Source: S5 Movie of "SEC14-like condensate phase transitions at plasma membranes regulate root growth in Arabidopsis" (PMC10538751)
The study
The authors examine SFH8, a SEC14-like lipid-transfer protein of Arabidopsis thaliana root cells, its partners (a protease, separase, and kinesin-7 motors), and the physical state of the protein in the cell. SFH8 has a predicted intrinsically disordered region (IDR) at its N terminus.

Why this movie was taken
It is part of the characterisation of cytoplasmic puncta carrying the SFH8 IDR. The single channel, shown in magenta on black, is taken to report a fluorescent tag at the N-terminal end of SFH8. The related figure uses mNeon-SFH8 in root epidermis, but the exact line, tag and root region are not stated for this movie, and magenta may be a display colour. No drug treatment is mentioned. It is a single small panel of 57 by 70 pixels, 100 frames, with no printed clock or scale bar. A related figure time-lapse used 2 s intervals; the interval here is not stated. The paper says its movies were corrected for bleaching and smoothed.

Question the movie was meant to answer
How do the SFH8 IDR puncta behave over time, in shape, position and relation to one another?

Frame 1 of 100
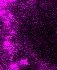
The system is a small patch of a plant cell, probably root epidermis, in which an N-terminal tag reports SFH8. SEC14-like proteins move phospholipids such as phosphatidylinositol between membranes and help supply phosphoinositides, which mark membrane identity and guide trafficking. SFH8 also carries a disordered N-terminal region. Such flexible segments can make many weak contacts, and in other proteins these gather molecules into condensates without an enclosing membrane. Because SFH8 partners with a protease, the tag could mark either the whole protein or a released N-terminal fragment; this channel cannot separate them.

The movie asks how the puncta behave: liquid-like bodies should round up, fuse and relax, whereas solid aggregates should keep their shapes, and vesicles might travel or touch without merging.

At the start, the tagged protein is unevenly distributed. It is concentrated in a band of several puncta within a diffuse pool, including one compact body and two neighbours close together beyond it. The adjoining region holds little protein and may be vacuole, which would confine the puncta to a thin layer of cytoplasm, but no marker confirms this. Noise at this scale makes the ragged outlines unreliable, and one frame cannot reveal whether the neighbours are merging, separating or merely adjacent.

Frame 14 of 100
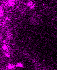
The puncta remain discrete while being carried through the cytoplasm, and two of them are drawing together. The compact body and the smaller one beside it move slowly the same way and keep their spacing, so cytoplasmic flow, or drift of the root itself, probably carries both. The pair beyond them behaves differently: the inner member follows a similar course, but its partner mostly slides sideways, so their gap narrows until they nearly touch. Drift alone would not change that spacing. Diffusion, local flow or cytoskeletal transport could, and nothing here identifies a motor.

Two bright centres persist, with only a narrow waist between them, so this is contact or near-contact rather than fusion. If they are liquid, the waist should widen and the pair should round up; vesicles or solid aggregates could simply stay side by side.

Another SFH8 punctum becomes distinct at the far end of the patch early on and persists. It may have arrived from outside the patch or the focal plane, or assembled locally.

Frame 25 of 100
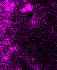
The two SFH8 puncta that had drawn together part again, so that encounter did not end in fusion. The inner one moves steadily away along the cytoplasmic band, while its partner creeps the opposite way to the edge of the patch and slips out of view. Bodies that had just been side by side therefore head in opposite directions, so one shared drift cannot carry both; uneven flow or transport is more likely. They may never have truly touched, since a small difference in depth would look the same, so this does not rule out a liquid state.

The moving punctum next reaches the compact body's smaller neighbour. Their signals briefly form one elongated mass, then spread and dim, leaving two weak patches. That could be transient contact and separation, passage at different depths, or loss of focus; the compact body also becomes hard to follow, so identities are uncertain.

At the far end, the persistent punctum brightens, through protein recruitment or better focus. A smaller body appears beside it, and the gap between them fills with signal. The joint outline remains elongated, suggesting contact, possibly early fusion or budding, but no rounding up yet.

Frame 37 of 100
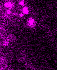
The SFH8 puncta at the far end keep meeting and parting, so contact there is reversible. The persistent punctum and its small companion first show a clear gap, then merge into one mass that becomes broader and more compact. A small body then reappears on the same side, and by the end it nearly touches the larger one again. This could be brief fusion followed by fission, as deformable condensates can do, or two bodies sliding over each other in depth and never mixing. The larger body does look rounder after the split, which mildly favours a liquid-like body, although smoothing also rounds outlines.

Just beyond the pair, a faint patch brightens almost in place into a distinct punctum, quickly at first, then persists. SFH8 may be condensing there, or an existing body may be rising into focus. Another punctum enters from the patch's edge. Meanwhile, puncta farther along the band fade; since others brighten, bleaching alone is an unlikely cause, and movement in depth or dispersal is more plausible.

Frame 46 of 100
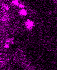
The large SFH8 punctum now appears to take in its small companion, the most fusion-like sequence so far. The gap between them fills, the companion persists briefly as a tapered tail on the larger body, and the tail then disappears within a frame or so. The compact body that remains stays single and becomes nearly round. Surface tension would produce this order of contact, bridging and rounding in a liquid-like condensate. However, the larger body does not clearly grow and its signal is saturated, so added volume cannot be checked. The companion could have slipped behind it or left focus, and the earlier merger reversed.

The large neighbouring punctum shifts the same way with little change in spacing, so shared flow or drift probably carries both. It also brightens, through recruitment or better focus, yet the two stay separate.

Another SFH8 body enters from the patch's edge and nearly reaches the small punctum there, which is itself closing on the rounded body. Farther along the band, two weak puncta become clearer and draw together, while others fade, so the population keeps rearranging.

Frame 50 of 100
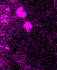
Three SFH8 bodies now gather into one connected mass, a stepwise coalescence that has not finished. The body entering from the patch's edge joins the small punctum ahead of it almost at once. The pair then moves in several times faster than the rounded body drifts, so shared flow alone cannot explain the meeting. Diffusion, uneven local flow or transport could. A thin link appears across the remaining gap, and one frame later the signals are continuous.

The joint outline becomes slightly more compact but keeps a deep notch on one side. If these are liquid condensates, surface tension should fill that notch. Adhering solid bodies or clustered vesicles would keep it, and saturation hides any internal boundary. Earlier contacts reversed, so persistence matters too.

The large neighbour stays separate, its outline only fluctuating. Farther along the band, the more diffuse of the two weak puncta fades without visibly enlarging its partner, which favours dispersal or movement out of focus over fusion.

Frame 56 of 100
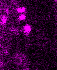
The connected SFH8 mass comes apart instead of rounding up, so the previous note's "coalescence" is better read as reversible contact or incomplete fusion. The notch deepens into a waist, the two lobes stay linked for several frames, then the link thins to a narrow contact and a clear gap opens. The lower lobe moves with the large neighbour while the upper one lags, so uneven cytoplasmic flow or transport probably draws them apart.

A stretched liquid bridge would neck and pinch off like this, and the lower body does become more compact afterwards. However, adhering solid bodies or tethered vesicles could also peel apart, and saturation hides whether any contents mixed. The upper body looks round just after the split, then broad and two-lobed in the last frame; its original pair may be reappearing, but one frame is too little to tell.

The large neighbour stays single. The weak punctum farther along the band fades, through dispersal or loss of focus.

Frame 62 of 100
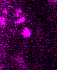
The upper SFH8 body touches its former partner once more, then weakens and breaks up, so this renewed contact also fails to end in fusion. The gap closes for about one frame as the bodies lean together. In the next frame the upper one is abruptly dimmer and stretched, and it then persists as two faint patches. The lower body does not enlarge as this happens, which argues against its absorbing the lost material. Because the lower body and large neighbour stay bright, bleaching is unlikely; partial dispersal or movement out of focus fits better. The two patches could be the original pair reappearing, but their identity is uncertain.

The lower body lengthens, becomes more compact, then extends a tapered tail in the last frame. A soft condensate pulled by flow could do this, as could a small body arriving alongside. The large neighbour stays single and drifts the same way at a similar rate, consistent with shared flow. Near the patch's edge, a small SFH8 punctum becomes clearer, through recruitment or better focus.

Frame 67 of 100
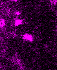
The lower SFH8 body draws its extension in and becomes compact, as a soft, liquid-like condensate would under surface tension. The extension first looks slightly pinched, like a small body alongside, then forms a flat bar with the main body. One frame later the bar has shortened into a rounded mass, which stays compact though its outline still fluctuates. This could be tail retraction or absorption of a small partner. An elongated solid turning end-on, or a companion leaving focus, would look similar, and no clear growth marks fusion.

The large neighbour moves on down the band while the lower body shifts sideways, so their gap widens. Shared flow therefore no longer explains both paths, and uneven streaming or transport is likely. The neighbour stays single but goes from nearly round to obliquely elongated, which one frame cannot establish as deformation.

The upper body's two patches reduce to one small, weak punctum without rejoining the lower body. The small edge punctum fades again, so its earlier brightening was transient.

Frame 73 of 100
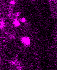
A new SFH8 punctum appears beside the lower body within about two frames, showing that bright puncta can still emerge late in the movie. A faint patch sharpens into a short bar, then into a compact spot as it moves toward the lower body. Rapid local condensation followed by rounding would look like this, but so would an existing body rising into focus, and the speed and movement favour arrival somewhat. A narrow gap remains, so no fusion has occurred.

The lower body stretches toward the weak punctum above it and then shortens, without clear growth. That punctum becomes diffuse, through dispersal or defocus rather than demonstrable absorption.

The large neighbour goes from obliquely elongated to more compact over several frames and stays single. This mildly supports a deformable body, though an elongated solid could simply be turning. It shares the lower body's sideways shift but also moves on down the band, again suggesting uneven flow or transport. Another punctum gradually enters at the patch's far edge. At the opposite end of the band, a hazy SFH8 patch that has been strengthening for many frames becomes a more distinct cluster, through gradual recruitment or a slow rise into focus.

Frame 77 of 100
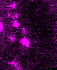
The newly arrived SFH8 punctum passes the lower body without lasting fusion. It closes the gap within one frame and dims as it does so, stays linked by weak signal for about two frames, then reappears beyond the body, heading for the large neighbour. It moves several times faster than either large body, so they do not simply share one drift; uneven streaming or transport probably carries it. By the end it is a faint, stretched patch still short of the neighbour, through dispersal or loss of focus. Some material could have passed to the lower body during contact, but that body shows no clear growth.

The lower body again stretches toward the weak punctum above, then shortens into a compact mass, as a soft body could, although a small companion moving out of focus would look similar. The large neighbour returns to an oblique, elongated outline, so its earlier compaction was not lasting rounding; deformation or turning remains possible.

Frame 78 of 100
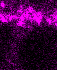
None of the SFH8 puncta followed so far is present in this frame, because the whole view changes within one interval. Both large bodies, the weak puncta and the faint traveller vanish together, the diffuse background pattern changes with them, and a broad band of tagged protein appears across the patch where most of the region had been dim. Mass dissolution and reassembly in one interval is very unlikely, as is fusion of the puncta into a band. A stray frame, a jump in root position or focus, or a cut to another region or recording fits better, so this is not evidence about condensate dynamics.

In this view, SFH8 forms an uneven, almost continuous band of irregular clusters, with a separate small punctum beyond it and little signal on the other side. The band could be cytoplasm crowded with puncta, or protein along a cell edge beside a vacuole; no marker distinguishes these. The clusters are ragged and joined rather than round, but with noise and saturation, one frame cannot show whether they are merging, adhering or simply overlapping.

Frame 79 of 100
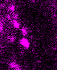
The SFH8 band is gone after a single frame, and the earlier scene resumes where it left off, so the same bodies can be followed across the interruption. The large neighbour, the lower body, the weak punctum entering from the far edge, the body at the side edge and the hazy clusters all reappear at or close to their previous places, displaced by no more than their own recent motion allows. The frame with the band was therefore foreign to the sequence, probably a stray frame or a momentary jump in position or focus, and it says nothing about condensation.

Across that short gap the system changes little. The large neighbour is still one obliquely elongated body. The small traveller that had passed the lower body lies a little nearer the neighbour, and it is brighter and more compact than just before. Its fading was thus not lasting dispersal; it probably returned to focus, although renewed condensation would look the same. Together with the lower body these form an oblique row beside a protein-poor region, possibly vacuole, with narrow gaps between them, so none has fused. A more diffuse SFH8 cluster persists at the patch's near edge.

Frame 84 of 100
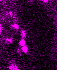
The large neighbour takes on a two-lobed, dividing form, its clearest fission-like change so far. For several frames this SFH8 body stays single and oblique, lengthening and then broadening slightly. Within one frame it then becomes two similar-sized lobes joined by a narrow waist, spanning a little more length but less width than before. A soft condensate pulled by uneven flow could neck this way, and the lobes are small enough to have come from the one body. However, saturation could have hidden two adjoining bodies all along, which only now slide apart or shift in depth. One frame cannot show whether the waist will break or refill.

Meanwhile, the small traveller beyond it edges closer until only a weak link separates them, so contact or near-contact is forming at one end as the other separates. The lower body, next along, stays distinct while its outline fluctuates. The farthest punctum loses definition, through dispersal or defocus, and a new one enters at the patch's edge in the last frame.

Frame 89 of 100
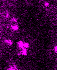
The largest SFH8 body does not complete the division suggested at frame 84. Its waist refills within one frame, and it remains a single oblique body for about two frames before narrowing again. Such reversible necking fits a soft condensate, but two adhering bodies that shift slightly would look the same.

The smaller punctum then joins it. It approaches slowly, forms a thin link, and moves in about three times faster over the last two frames, while the compact body farther along hardly moves. Local flow, transport or capillary pull after contact could drive this. Instead of the joint mass rounding up, the punctum slides to the flank of the upper lobe, leaving three joined lobes with a thin waist to the lower one. This is contact or incomplete fusion; clustered vesicles or solid bodies remain possible.

A separate weak punctum nearby brightens and compacts, then stretches and dims, so its gain was transient. Another SFH8 body enters at the patch's edge, across the protein-poor region.

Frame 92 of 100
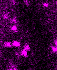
The three-lobed SFH8 cluster breaks and exchanges partners instead of coalescing. The upper lobe separates almost completely within one frame, nearly halts as it touches the flanking punctum again through a thin link, then pulls clear in a second step about as large as the first. The flanking punctum stays joined to the lower lobe, which drifts slightly the other way. If the earlier identities hold, the original large body has now divided, with the newcomer staying with one part. Uneven flow or transport probably pulls the lobes apart in these jerks. A liquid condensate with weak surface tension could neck and split this way, but loosely adhering bodies or tethered vesicles explain such quick partner exchange at least as simply.

The freed body is compact at first, then lengthens as it closes on the weak SFH8 punctum beside it. That punctum dims, then brightens again, and a narrow gap still separates them. The compact body farther along barely moves, so the whole view is not drifting. Across the protein-poor region, the edge body moves further in and another appears next to it.

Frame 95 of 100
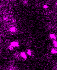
The freed SFH8 body joins the weak punctum it was approaching, while the other two lobes finish separating, so partner exchange continues. The weak punctum does most of the moving. It closes the gap within one frame, and by the next the pair forms one oblique mass. It then remains only as a dim tail on a compact main body that has not clearly grown. Early absorption would look like this, as at frame 46, but so would a small body sliding alongside or losing focus, and earlier contacts reversed.

The flanking punctum and the lower body thin their link over about two frames and part cleanly. The punctum moves farther than its partner and becomes brighter and more compact, through rounding or better focus. The lower body stays elongated, so it has not relaxed to a sphere.

Across the protein-poor region, the two edge bodies become a chain of three as another appears between them. The upper one moves away up the edge while the lowest drifts slightly the other way; probably local flow or transport separates them.

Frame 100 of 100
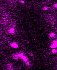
The SFH8 bodies exchange partners again, and the possible absorption at frame 95 is not borne out. The dim tail thickens into a lobe, then the main body is compact again with a faint separate patch below it. That patch brightens, lies briefly between two bodies, and joins the lower one in the last frame. The patch is probably the detached lobe, although a diffuse SFH8 cluster already lay nearby and could be its source. The body left behind becomes nearly oval, as a soft condensate would after pinching off.

The two bodies that had just parted rejoin within one frame. Their single mass lengthens and grows a tail instead of rounding, so flow may be stretching it, or one partner may have left focus.

In the edge chain, the upper body pulls clear while the other two repeatedly touch and part. Overall, the puncta are mobile, changeable in shape and reversible in contact, suggesting soft condensates; saturation and unknown depth leave liquid fusion unproven.

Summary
SFH8 is a lipid-transfer protein whose disordered N-terminal region could make many weak contacts and so gather into membrane-free condensates. Here the tagged N-terminus marks puncta within a diffuse pool, beside a protein-poor region that may be vacuole. Early on, puncta move along this band; one pair nears contact by frame 14 and parts by frame 25, its members moving opposite ways. The most fusion-like sequence ends at frame 46, when a small companion becomes a tail on a larger body, disappears, and leaves it nearly round. Three bodies then join by frame 50 but separate by frame 56. From frames 62 to 77 puncta stretch, compact, appear, fade and pass one another. Frame 78 alone shows an unrelated view, probably a stray frame or momentary jump; at 79 the same bodies resume almost where they were, so they can be followed across it. From frames 84 to 100 the large neighbour, followed as one body since about frame 30, necks, refills and splits, and the pieces exchange partners. Bodies also enter across the protein-poor region. Uneven cytoplasmic flow or transport probably drives much of this motion.

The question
The movie answers partly. The SFH8 puncta are mobile, changeable in outline, and repeatedly touch, link and part. Rounding around frame 46, compaction at frame 67, and necking and refilling at frames 84 to 89 are what soft, liquid-like condensates would show. Lasting coalescence is not established: contacts reversed at frames 25, 56 and 92, and no apparent merger gave clear growth. At frame 100, one joint mass is elongated and tailed while another body is compact. Adhering bodies, tethered vesicles or overlap in depth therefore remain possible. Saturation, smoothing, unknown interval and a single plane limit the reading, and the channel cannot separate whole SFH8 from an N-terminal fragment.

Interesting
1. SFH8 puncta touch more readily than they coalesce (frames 50 to 56, 89 to 100). A surface coat, viscous contents or membrane tethering could resist merging; so could slow exchange of the weak bonds themselves, which arrests merging in simulated condensates (PMC11788481). Confidence is moderate for reversible contact, low for its cause. Fast, unsaturated 3D imaging with a membrane dye, photoconversion of one partner, and FRAP would test mixing and fluidity.

2. Neighbouring puncta move at different speeds: a small one passes a large body by frame 77, and the same traveller, still followed after frame 78, speeds up before joining the large neighbour by frame 89. This could mean uneven streaming, cytoskeletal transport or capillary pull. Confidence is moderate that motion is not shared drift, low on mechanism. Tracking with actin and microtubule markers, drugs against each, and kinesin-7 mutants would help.

3. Some puncta brighten while others fade (frames 37, 62, 73). One brightens nearly in place from about frame 26, then holds a steady signal from about frame 42 to 83, and a hazy patch at the near end slowly strengthens from about frame 48 to 84. Both could reflect local assembly. Confidence is low, because focus could explain it; the small traveller faded at frame 77 yet was bright again at 79. Z-stacks with a reference cytosolic marker, plus an IDR-deleted SFH8, would test this.

